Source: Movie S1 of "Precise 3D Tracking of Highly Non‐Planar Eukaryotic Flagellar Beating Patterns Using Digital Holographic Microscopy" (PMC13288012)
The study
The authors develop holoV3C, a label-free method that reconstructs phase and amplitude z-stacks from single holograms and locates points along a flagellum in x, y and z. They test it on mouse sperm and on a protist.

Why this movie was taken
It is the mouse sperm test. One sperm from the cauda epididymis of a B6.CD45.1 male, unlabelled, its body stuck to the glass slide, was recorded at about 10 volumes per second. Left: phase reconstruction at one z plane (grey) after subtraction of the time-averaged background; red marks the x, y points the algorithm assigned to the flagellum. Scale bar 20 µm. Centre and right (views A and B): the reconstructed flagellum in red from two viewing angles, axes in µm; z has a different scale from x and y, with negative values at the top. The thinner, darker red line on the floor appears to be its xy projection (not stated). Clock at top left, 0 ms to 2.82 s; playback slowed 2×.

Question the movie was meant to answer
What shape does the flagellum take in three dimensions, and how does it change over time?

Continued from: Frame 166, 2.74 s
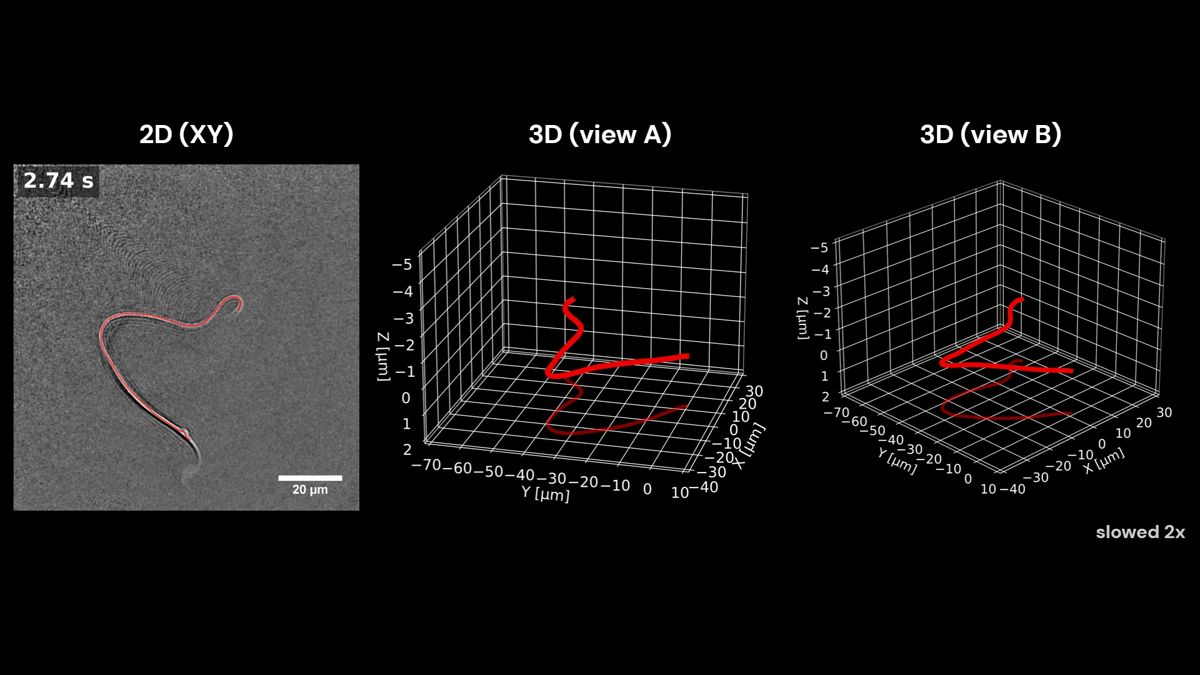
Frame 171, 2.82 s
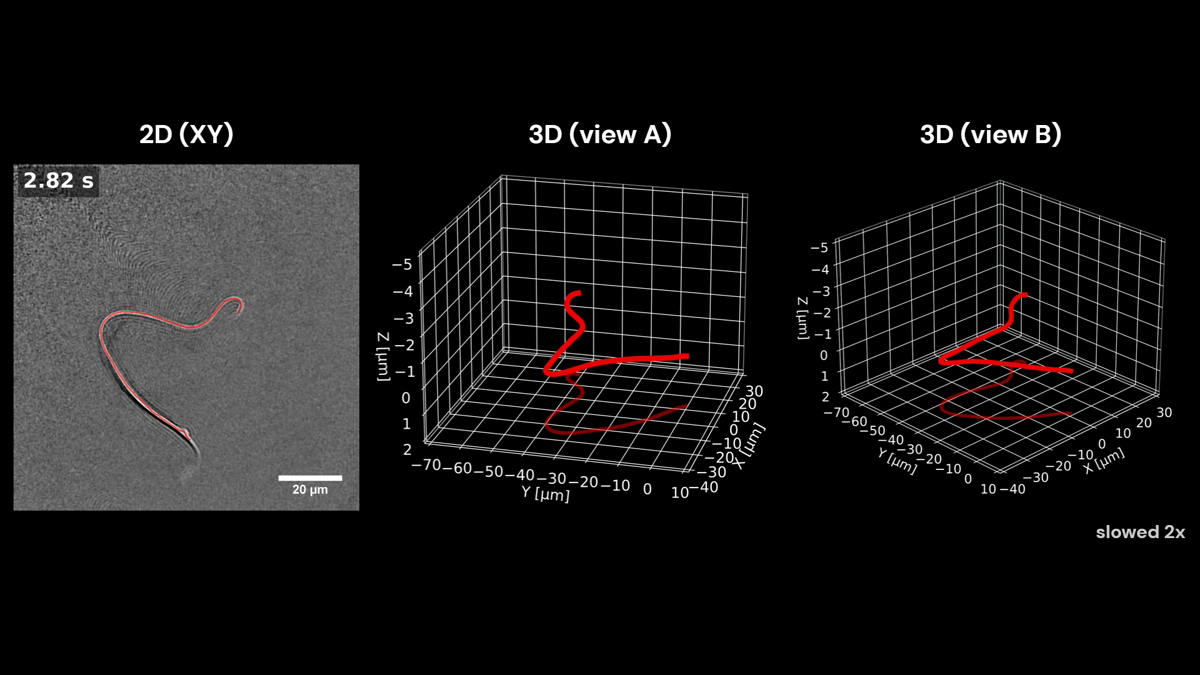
The flagellum still holds its formed bends, with almost no movement since 2.57 s, and the shaft nearer the head still shows no new reverse bend, so opposing dyneins have probably not taken over there. The broad bend and the reverse bend behind the tip have each crept about 1-1.5 µm tipward over this 0.25 s, a little in every record, while turning slightly more. Because both lie well inside the trace, this slight creep is not a tip error. It suggests that active dyneins or their attachments still resist straightening and add a little curvature, although a beat in step with the sampling would look the same.

The hook's traced arm regains about 1-2 µm, undoing its last shortening. Tracing of the faint tip therefore explains more of that loss than I allowed. The z shifts, about 0.2 µm at the tip and mid-proximal shaft, are within likely error.

The recording ends before another switch. Overall, this sperm bends mainly in plane, with its distal flagellum reaching a variable 1-4 µm from the proximal plane, but its true beat frequency remains unresolved.

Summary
This sperm's head end is held to the glass, so its flagellum bends without carrying the cell away. From other work, dyneins slide neighbouring doublets of the 9+2 axoneme, and structural linkages turn that sliding into bends; the dense fibres stiffen the shaft. Here, a recurring sequence was visible: a proximal bend sharpened, a reverse bend separated it from a distal hairpin, and the older bends moved tipward and ran off. Same-sense bends lay roughly 40-45 µm apart. Propagation was clearest at 581-664 ms and at 1.41-1.49 s, when the bends advanced about 13-14 µm together. New mid-shaft reverse bends, probably marking dynein switching, were apparent at 0.33, 1.49, 1.83 and 2.32 s. The shape crept slowly at 0.83-1.41 s and nearly stalled at 1.91-2.16 s and 2.57-2.82 s; large tipward steps at 1.74, 2.24 and 2.57 s probably marked bend release, though at 2.57 s the proximal bend mainly gained curvature. Apparent intervals of 0.33-0.5 s may hide whole beats. The proximal shaft stayed near z = 0 while the distal arm rose, reaching nearly 4 µm at 332 ms and 1.66 s.

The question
The movie answers partly. The flagellum forms a mainly in-plane series of alternating bends over roughly 100 µm, with a distal arm usually 1-4 µm from the proximal plane, always on the same side when clearly displaced. This excursion is about 3 µm at 0 ms, 1.5 µm at 664 ms, nearly 4 µm at 1.66 s and 1 µm at 2.24 s. It is small beside the roughly 14 µm z envelope reported for another tethered mouse sperm [PMC6023239]. Changes along the whole arm are convincing; submicrometre shifts at the faint tip are not. Bends move tipward. True frequency and the transitions between shapes are unresolved at this sampling rate, and the first 10 µm or so beyond the head were not traced.

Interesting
1. The distal arm flattened from about 2.5-3 to 1 µm during releases at 2.24 and 2.57 s, but much less at 1.74 s, when the climb even began nearer the head as the bends moved tipward. Out-of-plane displacement is therefore not simply carried by the bends; release may relax distal twist. Confidence is moderate for flattening, low for twist. Faster 3D imaging with beads of known height would test it.

2. Bends stalled for varying times, then jumped. Dyneins may hold curvature until a switching threshold is reached, but uneven recording could imitate this. Even sampling of a steady beat could not give both still and large steps; runs of near-identical records would need about 12 Hz, above the 3-9 Hz measured in mouse sperm [PMC4354980, PMC8159377]. Confidence in true stalling is low to moderate. Imaging the same cell at several hundred volumes per second with timestamps, while varying ATP in demembranated sperm, would separate these.

3. The main bend kept to one side throughout, apparently the side to which the head's hook points, and its mirror image never appeared; the untraced midpiece curved the other way. The mean shape of tethered mouse sperm has the same arrangement, anti-hook in the midpiece and pro-hook beyond [PMC8159377], so the asymmetry may be normal, though attachment, calcium or sampling of one phase could add to it. Confidence is moderate for the asymmetry, low for its cause. Measuring mean curvature at high speed in attached and free sperm, with calcium varied, would test it.

